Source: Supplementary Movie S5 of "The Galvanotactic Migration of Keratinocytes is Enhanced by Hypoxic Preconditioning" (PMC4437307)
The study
The authors culture primary skin keratinocytes from newborn BALB/c mice, keep them in normal or low oxygen beforehand, then apply a direct-current electric field (EF) and track how the cells move.

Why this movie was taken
It tests the role of reactive oxygen species (ROS) using NAC, a general ROS scavenger, added 30 min before the field. Six panels: top row (A-C) normoxia, bottom row (D-F) hypoxia pretreatment (2% O2, 6 h); columns from left to right are control, 2 mM NAC and 5 mM NAC. All are in an EF of 50 mV/mm, anode (+) left, cathode (-) right, under normal oxygen during filming. Transmitted-light greyscale images with no fluorescent marker; the coloured lines are drawn cell tracks and the yellow arrowheads mark direction of movement. Images were taken every 3 min; the printed clock runs from 0 to 180 min. Scale bar 50 µm.

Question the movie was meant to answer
Does scavenging ROS change the direction or the amount of keratinocyte movement in the field, and does this depend on NAC dose or on oxygen pretreatment?

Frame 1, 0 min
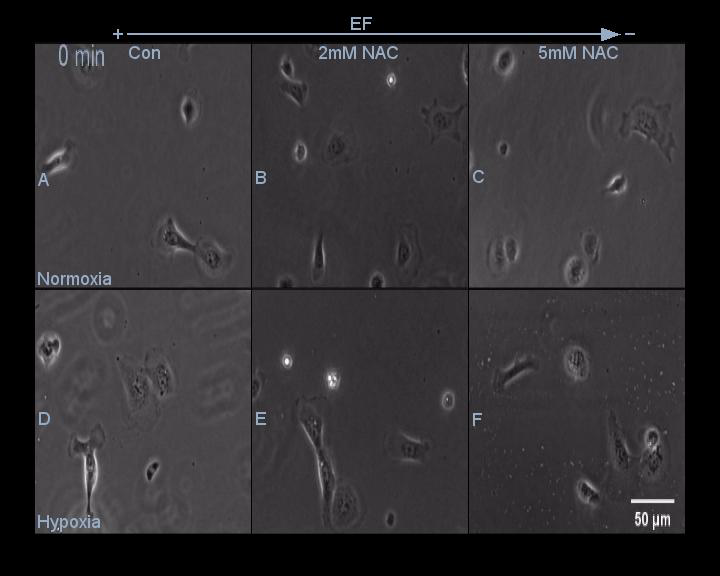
These are primary mouse keratinocytes, the epidermal cells that crawl to close a wound. Each crawls by pushing out a flat, actin-driven lamellipodium, gripping the substrate through integrins and pulling its rear forward by myosin contraction. Broken skin generates its own electric field, with the wound as cathode, and in other work keratinocytes generally migrate toward the cathode, probably by biasing receptors and PI3K/Rac signalling to one side. ROS, from mitochondria or NADPH oxidases, can tune such signalling by oxidising phosphatases, and low oxygen can raise them. NAC therefore asks whether ROS set the compass, the motor or both; a lost compass would leave cells wandering, a weakened motor would shorten their paths.

At time zero the cells share no cathodal polarity. A hypoxia-pretreated control cell spreads a fan-shaped lamella across the field axis and trails a long, thin tail, while others are elongated at various angles or spread with no clear front. Most cells are sparse, though some touch, so neighbours could tug on them. Spread cells in both NAC doses show that 30 min of scavenger has not abolished adhesion. A few compact, phase-bright cells are probably loosely attached or dying, and may never migrate. Without tracks yet, neither speed nor direction can be judged.

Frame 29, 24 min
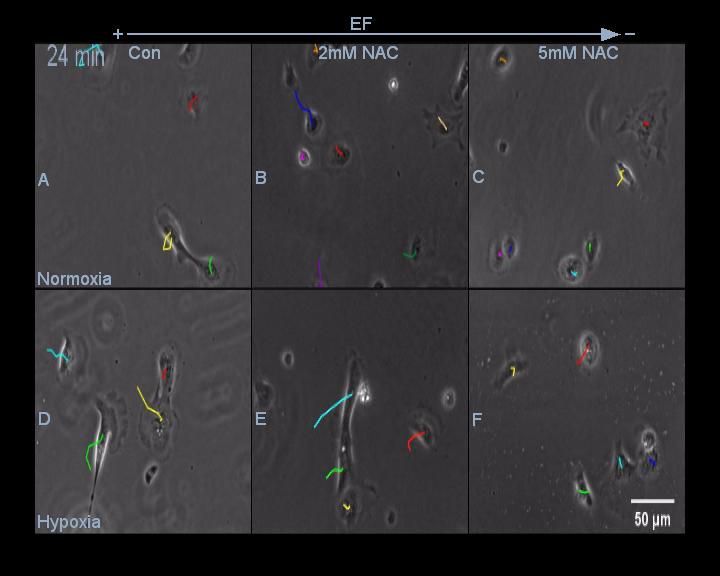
The hypoxia-pretreated control cells are beginning to read the field. The fan-shaped cell has swung its lamella toward the cathode while its tail stays anchored behind, so protrusion has probably been re-aimed before the rear lets go. A compact neighbour nearer the anode has flattened, spread a cathode-side lamella and moved that way, so my suggestion that compact cells may never migrate was too pessimistic for this one.

Hypoxic cells in 2 mM NAC also drift cathodally. The upper cell of the elongated group travels farthest, obliquely, and may be tugging its partner. In hypoxia with 5 mM NAC, paths are mostly short, hinting at a weakened motor.

Normoxic cells show less agreement. One control cell circles back on itself, and another leaves the field toward the anode. Cells in 2 mM NAC mostly move across the field or obliquely, and those in 5 mM barely advance. With so few cells and 24 min, any NAC effect remains tentative.

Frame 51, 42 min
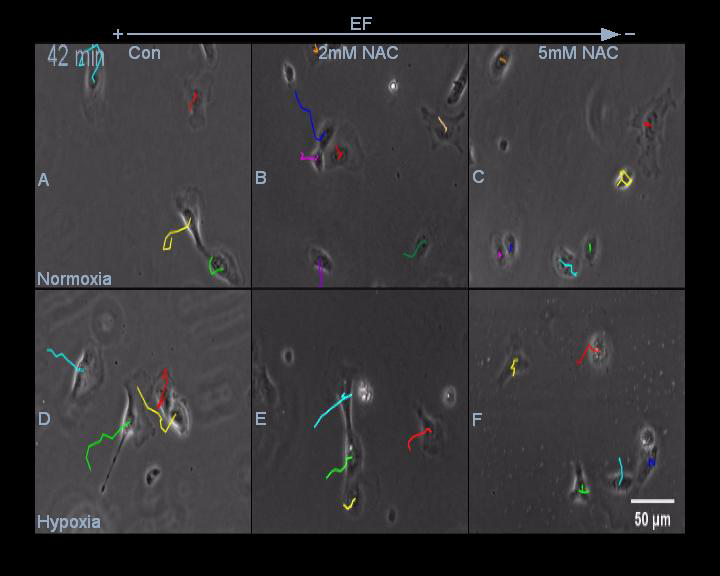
The hypoxia-pretreated control cells are now turning aimed protrusion into transport. The tailed cell keeps advancing cathodally, and between 39 and 42 min its tail tip lets go and springs about 25 µm toward the body, so a rear adhesion has probably failed under tension; the anode-side cell leads with a broad cathodal lamella. The two neighbours, touching since the start, draw closer as the upper one slides across the field beside the other. The lower one pulls in and rounds up at 39 min, then respreads with a cathode-side crescent within minutes. This suggests contraction and loss of grip followed by re-polarisation; contact alone is an unlikely trigger, because they were already touching.

Normoxic cells are catching up: the control cell that circled now heads cathodally, still joined to its partner by a thin strand. In 2 mM NAC, a compact cell flattens and moves cathodally, and its neighbour spreads a cathode-side lamella without moving its body. My earlier "mostly across the field" therefore no longer fits; the compass seems partly intact.

With 5 mM NAC, normoxic cells stall, loop or drift anodally. Hypoxic ones mostly make short or cross-field moves, though one travels cathodally. Both compass and motor may be affected.

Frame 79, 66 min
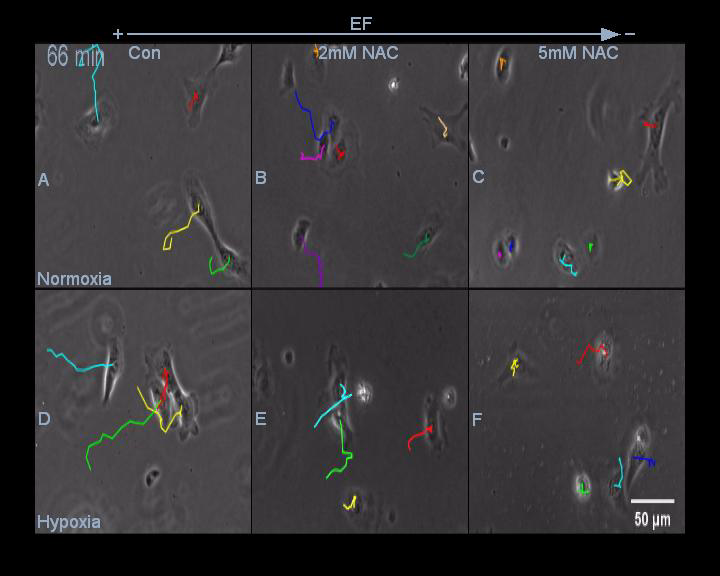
The hypoxia-pretreated control cells keep both compass and motor running. The tailed cell's long tail persists to 51 min and is gone at 54, so it retracted within one 3-min step; the shortened cell then advances until it meets the two ahead. That order suggests its last rear adhesions gave way under myosin tension, freeing the body. The anode-side cell, stretched across the field, travels about as far cathodally (roughly 35 µm), while the front pair mostly respreads in contact, so crowding may be slowing it.

In hypoxia with 2 mM NAC, the lowest cell of the chain separates at about 60 min and its neighbour shifts quickly toward the upper cell, across the field. This is probably recoil of a tensed link, so that long step is poor evidence of electrotaxis.

My "catching up" was premature: one normoxic control cell travels across the field and the bridged pair creeps cathodally. One normoxic 2 mM cell turns anodally. At 5 mM, most cells stall; one in each oxygen group goes anodally, and a hypoxic one rounds up, consistent with weakened grip.

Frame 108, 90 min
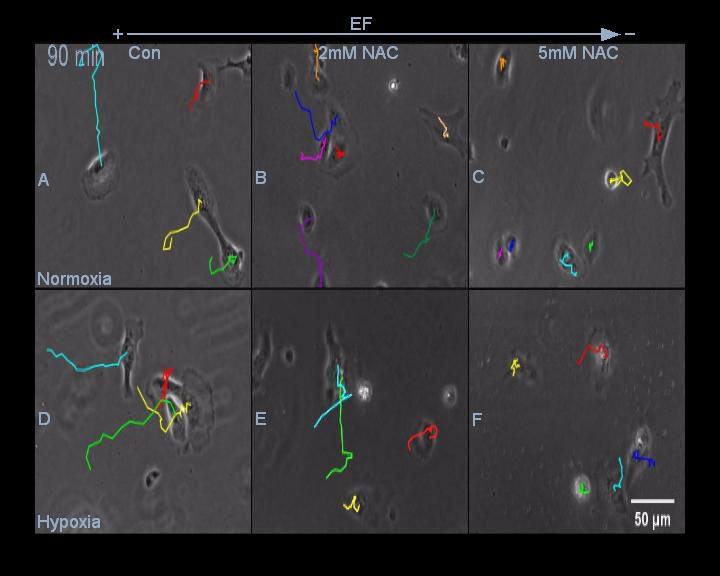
The hypoxia-pretreated control cells still read the field, but contact now separates aiming from travel. The touching group withdraws a cross-field protrusion by about 84 min and opens a broad lamella on the cathode side, while its cell bodies advance little. Actin assembly is probably still biased cathodally, with cell-cell adhesion holding back transport. The free anode-side cell keeps moving cathodally, about 17 µm.

One normoxic control cell shows a strong motor without an aligned compass: it creeps behind a broad lamella spread across the field, rounds up at 87 min, and by 90 min has jumped about 25 µm in three-minute steps and respread as a fan, probably after its rear grip released.

With 2 mM NAC, normoxic cells take oblique or cross-field steps. In hypoxia, the chain cell keeps closing on its upper partner, too persistently for recoil alone as I proposed; active crawling or sustained pulling is likelier. Another hypoxic cell shortens and curls back anodally. At 5 mM, both oxygen groups largely stall, strengthening the case for a weakened motor, though few cells are tracked.

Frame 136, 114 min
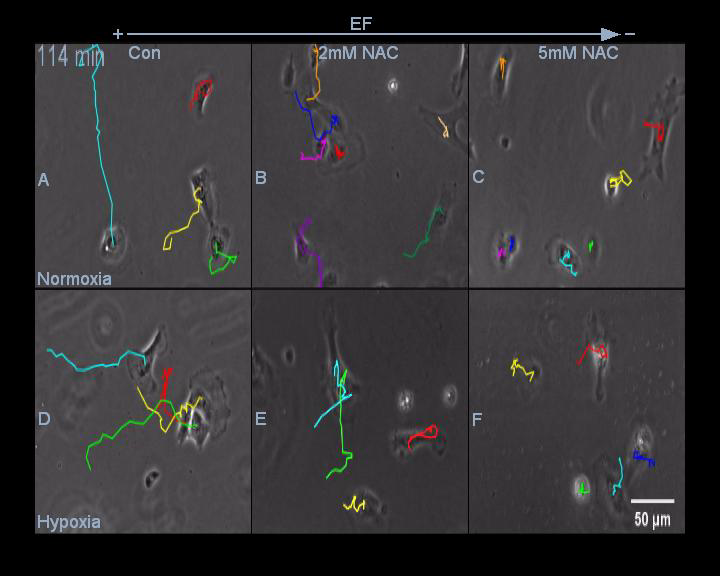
The hypoxia-pretreated control cells now move cathodally as a group. The upper cell of the touching cluster first stretches its body along the field, then pulls in its anode-side rear by about 105 min, and the bodies shift roughly 25 µm behind the shared cathodal lamella. Contact therefore delayed transport rather than blocking it, as I had implied. The free anode-side cell follows, about 20 µm.

The fast normoxic control cell glides on for about 70 µm, almost straight across the field. One rear release cannot explain this; sustained protrusion coupled to rear contraction is likelier, with self-maintained polarity probably overriding the field cue. Nearby, the bridged pair shortens as its lower cell moves anodally toward its partner, probably pulled by contraction.

At 2 mM NAC, normoxic cells turn or cross the field, while a hypoxic one elongates along the field without net cathodal progress. At 5 mM, normoxic cells stay stalled; one hypoxic cell advances about 15-20 µm cathodally, so the weakened motor is not uniform and some directionality may survive.

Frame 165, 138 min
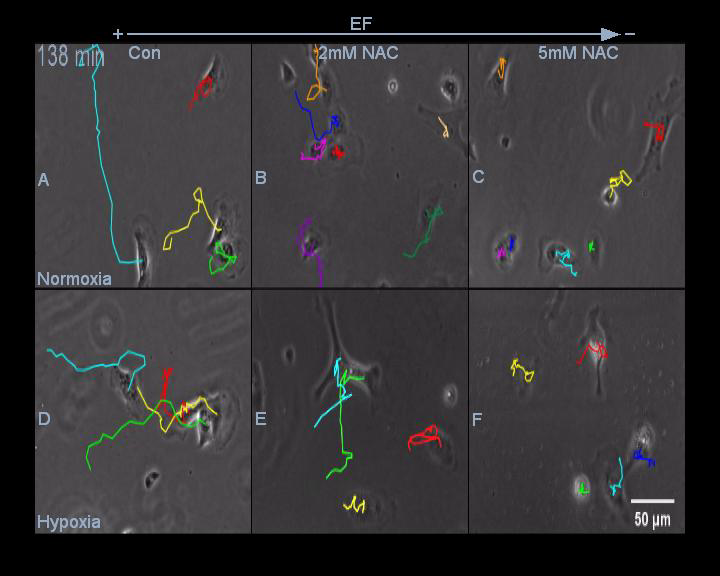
The fast normoxic control cell shows its compass was masked, not lost: it turns almost a right angle, travels about 25 µm cathodally and reshapes into a crescent lying across the field. That suits a front-rear axis rebuilt along the field, although a spontaneous turn is possible. The bridged pair closes as its upper cell compacts by 120 min, then swiftly joins its partner, probably by rear release and pulling through the link.

The hypoxia-pretreated controls diverge. The free anode-side cell curls back anodally, so my "keeps moving cathodally" no longer holds; the cluster still edges cathodally.

In hypoxia with 2 mM NAC, the chain cell opens a cathode-side lamella and its body follows about 20 µm, while the cell stretched along the field pulls in its anode-side end and settles cathodally. Directionality thus partly survives. A rounded neighbour slides out of view cathodally, perhaps loosely attached and drifting. Normoxic 2 mM cells mostly loop or hold position. At 5 mM, both oxygen groups make little net progress, favouring a weakened motor.

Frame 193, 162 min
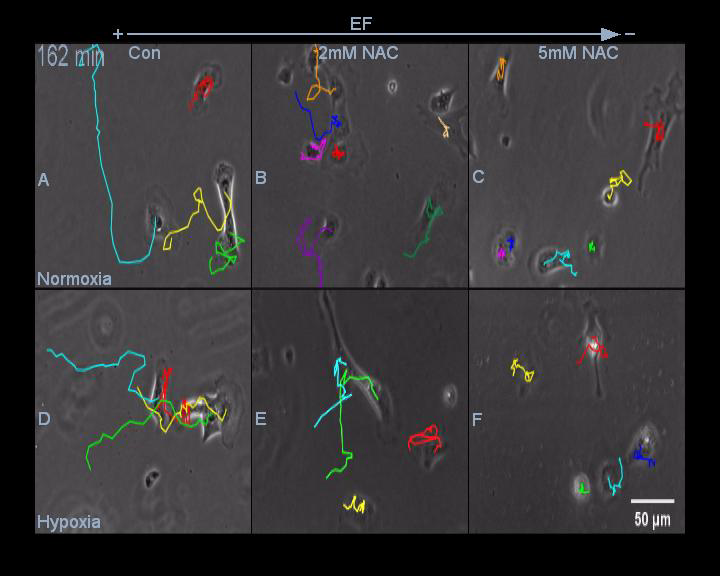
The two control groups now separate a strong motor from a well-aimed one. The fast normoxic control cell curves back across the field for about 40 µm, gaining only about 15 µm cathodally, so my reading of its turn as a masked compass re-emerging looks weak; spontaneous turning fits as well. Its bridged neighbours draw apart again but stay joined, stretched end to end into one taut column across the field, probably by opposing crawling.

The hypoxia-pretreated anode-side control ends its curl, narrows across the field and travels about 30 µm cathodally, so its reversal was temporary. The cluster edges forward behind its cathodal lamella.

In hypoxia with 2 mM NAC, the joined cells withdraw their anode-side arm between 144 and 150 min, and the chain cell advances obliquely cathodally as a spindle, still linked behind to its upper partner. Losing the anode-side arm leaves the cathode-side front dominant, so some field alignment survives. One normoxic 2 mM cell gains about 20 µm cathodally.

At 5 mM most cells still stall; one normoxic cell spreads and creeps anodally, so it can still protrude.

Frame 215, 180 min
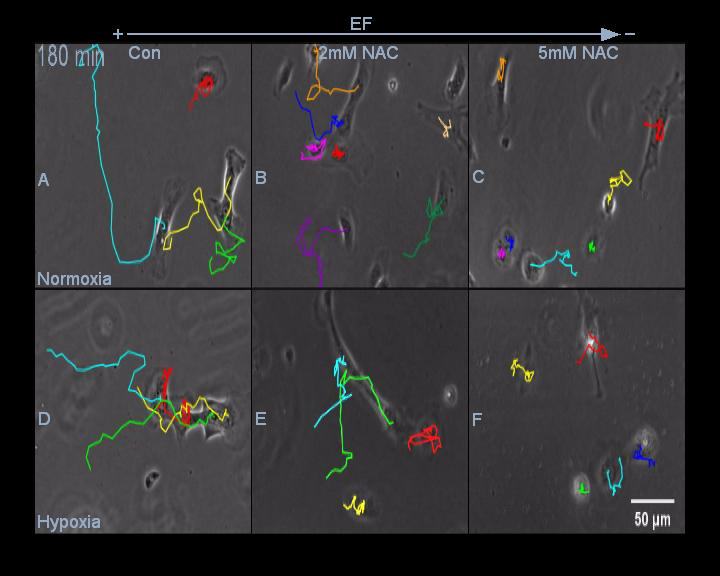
Scavenging ROS at 2 mM leaves the compass readable: two normoxic cells that had looped now run cathodally for about 20-27 µm, one as a crescent lying across the field. My emphasis on their looping and holding position therefore undersold surviving electrotaxis. The hypoxic 2 mM spindle advances almost 30 µm obliquely cathodally and closes on a neighbour ahead, while the long thin process behind it, which runs back through its upper partner, stays extended; it is probably held by that link as well as by its own rear adhesions.

The fast normoxic control cell stops and stretches both ends across the field, probably with two competing fronts. In the bridged pair, the lower cell follows its partner, so the joined column shifts across the field without parting. The hypoxia-pretreated cluster holds its cathodal lamella but barely advances.

At 5 mM most cells stall; one normoxic cell creeps anodally and compacts, reaching about 50 µm from its start. Over three hours, the anode-side and once-tailed hypoxia-pretreated controls gained roughly 135 and 145 µm cathodally, 2 mM cells at most about 75, and 5 mM cells at most about 20. This favours dose-dependent loss of motility and directional gain, though toxicity or other thiol effects of NAC remain possible.

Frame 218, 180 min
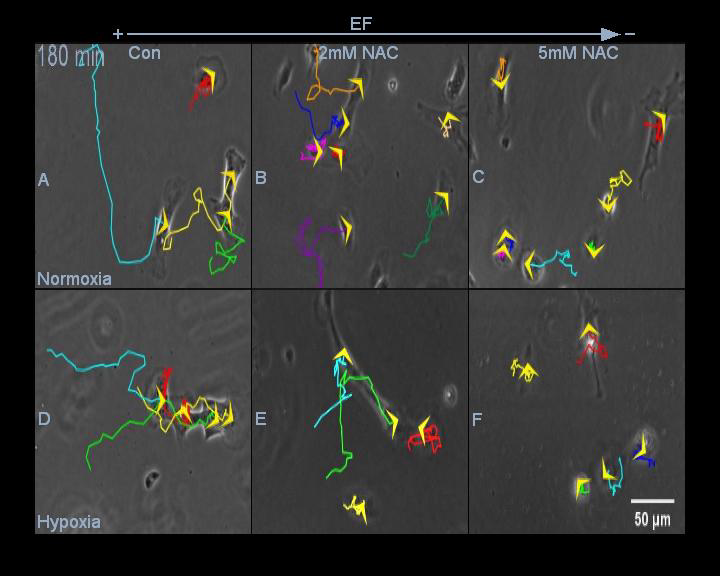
The cells do not move here: the clock stays at 180 min, and only the authors' arrowheads, marking each cell's direction, are added. They make the compass easier to compare. All hypoxia-pretreated controls end aimed at the cathode, one of them obliquely. So does every normoxic control, though mostly obliquely, and so do most normoxic 2 mM cells. In hypoxia with 2 mM NAC the directions split, although the spindle cell has gained about 75 µm cathodally. At 5 mM they scatter: most point across the field or anodally, and only one in each oxygen group points obliquely cathodally.

The normoxic 5 mM cell that travelled about 50 µm anodally shows a motor still running without cathodal aim. High NAC therefore seems to weaken both motor and compass, perhaps because ROS normally support the signalling that biases protrusion. In glioma cells, likewise, 10 mM NAC abolished cathodal migration (PMC3629049). An arrowhead on a nearly stationary cell says little about guidance, and NAC toxicity cannot be excluded with so few cells.

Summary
Each keratinocyte crawls by combining lamellipodial protrusion, integrin grip and myosin-driven rear release, and the field probably biases where protrusion forms. At 0 min the cells showed no common polarity. By 24-42 min hypoxia-pretreated controls had aimed lamellae at the cathode. The tailed cell's tail tip let go at about 42 min and the tail was gone by 54; the cell then joined two neighbours that had touched from the start, and the cluster moved cathodally behind a shared lamella around 105-114 min. The anode-side and once-tailed hypoxic controls gained about 135 and 145 µm cathodally by 180 min, despite one temporary reversal in the first. Normoxic controls also ended cathodal of their starts, by roughly 15-95 µm, and the fastest first ran far across the field.

With 2 mM NAC, most cells looped or took oblique paths, but many made modest cathodal gains. The largest was about 75 µm, by a hypoxic cell that became a spindle. With 5 mM, most cells stalled from the first hour; exceptions included a normoxic cell that crept about 50 µm anodally.

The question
The movie answers partly. NAC reduces both cathodal gain and movement, most clearly at 5 mM, where the 114, 162 and 180 min frames show short tracks and scattered final directions in both oxygen groups. Median cathodal gains were about 120 µm in hypoxic and 45 µm in normoxic controls (four cells each), about 30 µm at 2 mM and near zero at 5 mM. At 2 mM cathodal bias survives. Oxygen pretreatment matters most without scavenger, so NAC removes more movement from the hypoxic group, and the oxygen difference largely disappears at 5 mM. The normoxic 2 mM effect is uncertain, because its gains overlap the few controls.

ROS supporting motor and compass fits. In glioma cells NAC abolished cathodal migration, and overexpressing mitochondrial superoxide dismutase did so without slowing the cells (PMC3629049). In the study's companion movies, single cells without a field move little or wander with no shared direction, and 2 mM NAC cuts six-hour sheet advance in the field from about 130 to 60 µm after hypoxia, close to the no-field 70 µm. Stalled cells still reveal little about guidance, and toxicity, thiol effects and NAC without a field are untested here.

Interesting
First, the fast normoxic control ran nearly straight across the field, about 140 µm between 42 and 114 min, before turning. Self-sustained polarity may outcompete a weak 50 mV/mm cue. The run is clear, the cause uncertain. Stronger or reversed fields, with a Rac or PI3K reporter, would test it.

Second, the touching hypoxic controls kept a cathodal lamella while their bodies stalled around 66-90 min, then advanced by 114 min. Contact may delay transport without erasing direction. I am moderately confident of the sequence, less of the mechanism. E-cadherin blockade, or isolated cells compared with pairs, would test it.

Third, in NAC after hypoxia, some cells kept long thin processes: the 2 mM spindle's at 162-180 min and a 5 mM cell's from about 96 min. The hypoxic control's tail released within an hour. Scavenging may hinder rear detachment, but this is a low-confidence guess from few cells: the spindle's process runs through a joined partner, and an untreated normoxic pair also stayed bridged through much of the movie. Paxillin imaging, myosin phosphorylation and local peroxide rescue would test it.

